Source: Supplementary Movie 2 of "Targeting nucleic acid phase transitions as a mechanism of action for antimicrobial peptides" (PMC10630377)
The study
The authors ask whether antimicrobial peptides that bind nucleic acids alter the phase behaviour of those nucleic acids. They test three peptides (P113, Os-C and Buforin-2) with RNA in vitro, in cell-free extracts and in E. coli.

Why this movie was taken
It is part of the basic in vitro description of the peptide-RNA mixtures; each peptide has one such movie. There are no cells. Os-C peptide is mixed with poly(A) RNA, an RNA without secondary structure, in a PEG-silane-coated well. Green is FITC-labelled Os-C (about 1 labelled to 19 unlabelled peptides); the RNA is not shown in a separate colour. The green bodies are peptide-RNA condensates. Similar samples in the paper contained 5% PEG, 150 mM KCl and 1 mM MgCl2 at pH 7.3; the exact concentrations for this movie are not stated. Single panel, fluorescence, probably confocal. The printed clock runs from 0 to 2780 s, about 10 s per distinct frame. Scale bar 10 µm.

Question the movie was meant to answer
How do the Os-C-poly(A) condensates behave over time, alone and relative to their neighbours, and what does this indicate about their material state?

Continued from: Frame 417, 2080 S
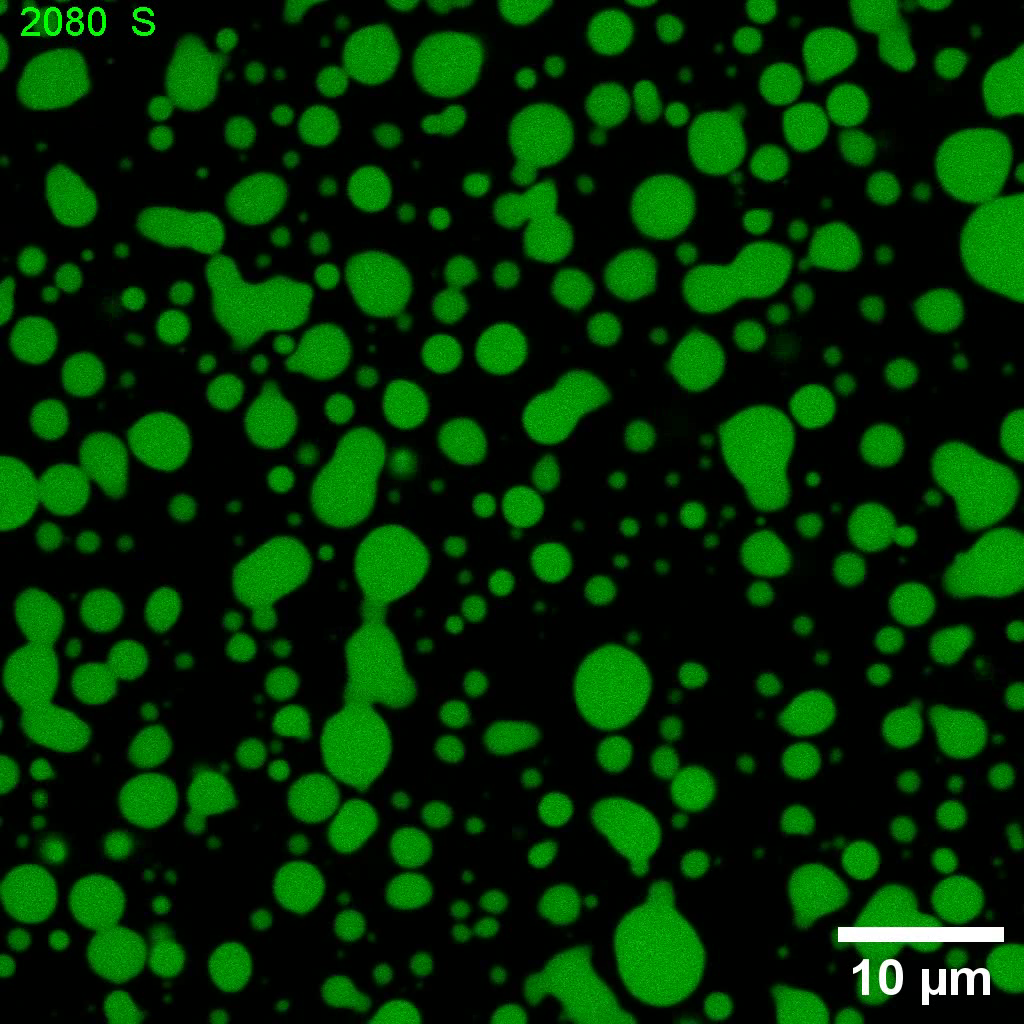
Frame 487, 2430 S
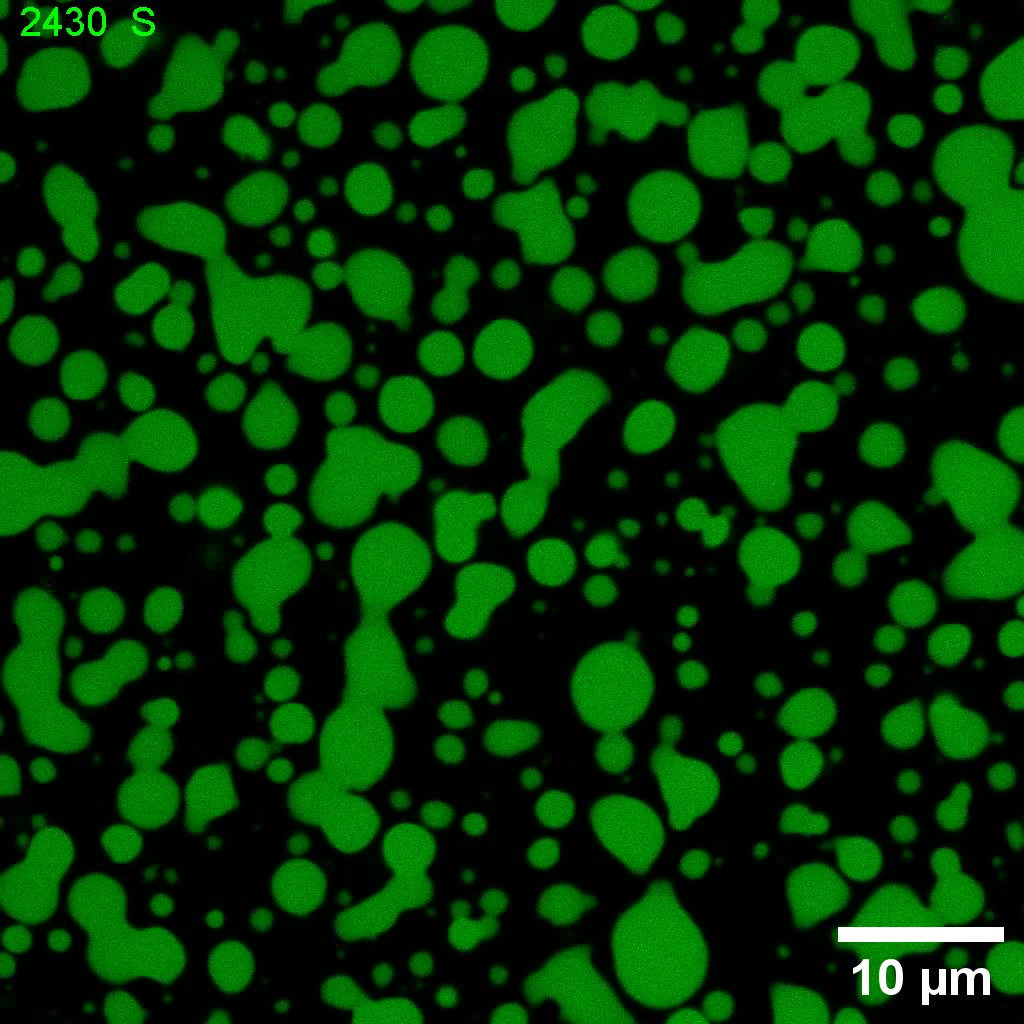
The Os-C-poly(A) condensates are still liquid enough to fuse, but their joined outlines look increasingly held by the surface. Two newcomers join the elongated body left of centre from opposite sides: the small one first seen at 2075 s drifts and merges by 2140 s, while a larger one that was already a haze at 2070 s sharpens, joins by 2195 s and is now a broad lobe. At the top centre, a row of neighbours links by about 2270 s, and a haze then lands on it by 2340 s and thickens it into one irregular body.

Settled neighbours also connect on their own. At the left edge a row of once-separate condensates is one chain about 12 µm long by 2250 s, the long column has reached a freshly fused pair below it by 2150 s, making about 20 µm, and the two very large bodies at the right edge widen their neck into one mass.

The capsule right of centre has nearly lost its waist while its length is almost unchanged, and the left-edge trio filled its notches at a constant length near 9.8 µm. Material flows sideways into necks but ends do not retract, which favours pinned edges over bulk hardening. Slow stiffening cannot be excluded; many tiny bodies persist, so ripening still looks minor.

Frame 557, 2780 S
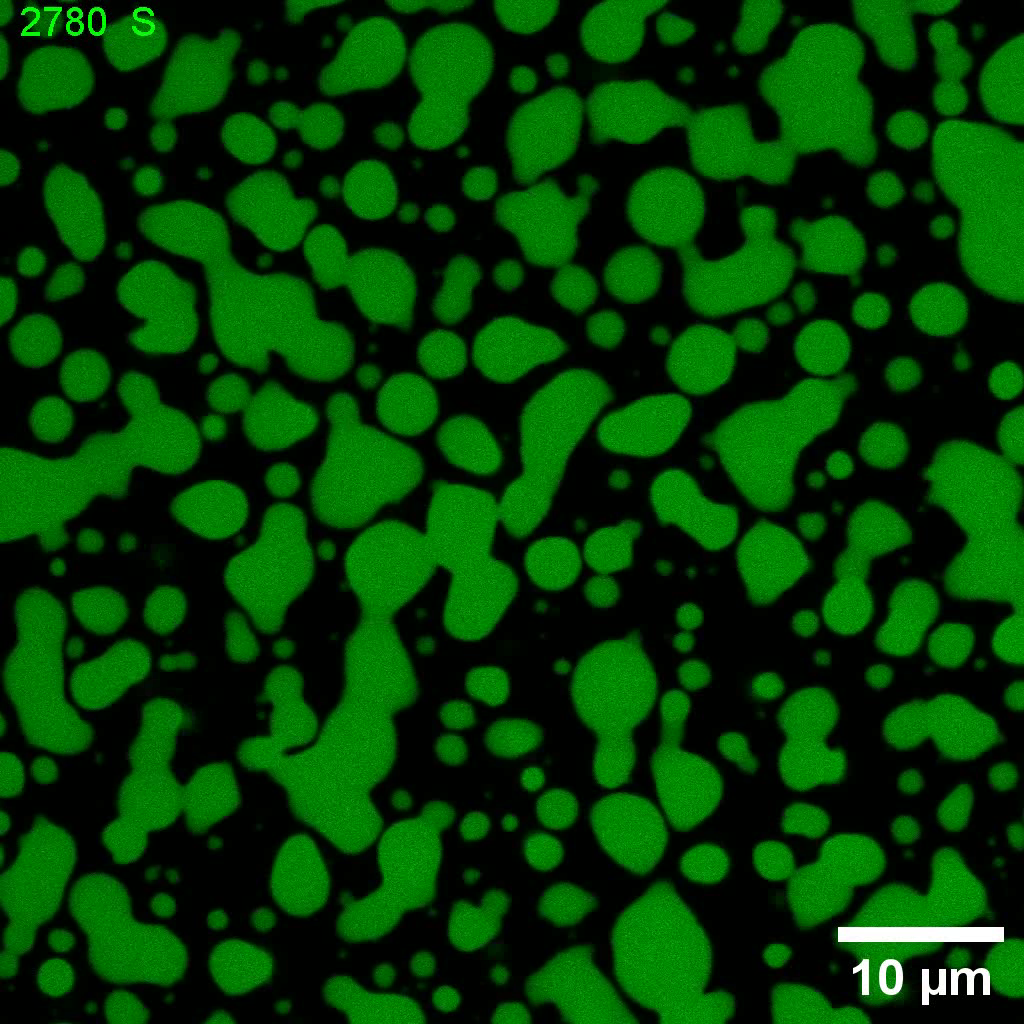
The Os-C-poly(A) condensates remain fluid enough to merge and fill gaps 46 minutes in, though they rarely regain round outlines. Near the upper-right corner, a cluster enclosing a small pocket of dilute solution fills it by about 2665 s. The long column gains a side arm and, by about 2625-2665 s, connects to a newly fused pair beside its upper end.

Arrivals still trigger fusion. Right of centre, one blurred at 2605 s joins a two-lobed resident by about 2630 s, but the product still has a waist at 2780 s. Just above it, an oval resident takes an arrival at each end and becomes a smooth, longer body. Below centre, a small condensate that already touched a large sphere now has a thick neck to it; a newcomer landing on its far end at about 2625 s lengthens it, and it survives as a stalk. In a free liquid, its higher Laplace pressure should drive it into the sphere.

Edges advance into gaps but barely retreat, so surface pinning probably preserves the shapes despite the PEG-silane coating. Overall, this supports viscous liquid condensates that coarsen by settling, widening and coalescence; tiny bodies join neighbours or persist but do not dissolve, which argues against substantial ripening. Shape alone cannot exclude gradual stiffening; photobleaching recovery could test internal mobility.

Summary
Os-C and poly(A) RNA form a dense, peptide-rich phase, probably held together by contacts between the cationic peptide and the phosphate backbone; the RNA itself is unlabelled. At 0 s the condensates are round, dispersed and at most about 1.2 µm across. Through 350-700 s, bodies settle from solution, with arrivals of 2-3 µm from about 525 s, probably after fusing on the way down. Where they touch, they coalesce: the small early pairs shorten and round, while larger ones from about 570 s round only by growing wider. Settled neighbours also fuse, first into teardrops, then by 1750 s into capsules and lobed trios. By 2070 s, merging has outpaced rounding, and chains such as a 16 µm column appear. At 2430-2780 s condensates still fill necks and gaps, but their outer ends barely retract, leaving irregular bodies over almost half of the imaged plane, against less than 1% at the start. Early coverage comes mostly from newcomers; later it comes mostly from joined and widening residents. Coarsening is thus driven by sedimentation and coalescence, with viscosity and probably surface pinning setting the shapes. Tiny condensates persist beside large ones throughout, although fewer remain as neighbours absorb them.

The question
The movie answers this partly. Isolated Os-C-poly(A) condensates stay mostly round and in place but slowly widen, while touching ones fuse, which shows liquid-like behaviour. The clearest evidence is the small early fusions, one of which shortens from 1.7 to 1.35 µm with no gain in area, and the necks that keep filling to the end, as in the left-edge trio. The egg-shaped pair at 700 s, nearly round by 1750 s, is weaker evidence, because its length never fell (3.3 to 3.8 µm) while its width grew. Fusion continues to 2780 s, so complete hardening is excluded. Slow relaxation suggests high viscosity, but the irregular shapes could reflect surface pinning, gradual stiffening or both. The movie gives no direct measure of viscosity or internal mobility, and says nothing about how RNA moves.

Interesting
First, large fused bodies fill their necks but do not shorten, and this is true from about 570 s, not only late. Among trackable larger pairs, length changes by about 0% in 140 s here, against about -9% in the P113 movie and -4% in the Buforin-2 movie. The few small Os-C pairs still shorten. Surface grip that differs between peptides probably explains this better than ageing (moderate confidence; droplet size, focus and crowding also differ). Fusing young and old condensates in suspension or on other coatings, with photobleaching recovery over time, would separate the two.

Second, isolated large bodies widen by up to a fifth in 350 s at 700-1050 s, while small ones barely change. Spreading on the surface, capture of suspended bodies or focus drift could do this (low to moderate confidence). Side views from image stacks would show whether they flatten at constant volume.

Third, almost none of the tracked tiny condensates vanished; they persisted or joined neighbours. Passive ATP-polylysine-type coacervates also show no measurable Ostwald ripening (PMC8217494), so weak ripening may be general for such charged complexes (moderate confidence). Tracking isolated bodies after suspended material is washed out with matched dilute phase would show whether they shrink.

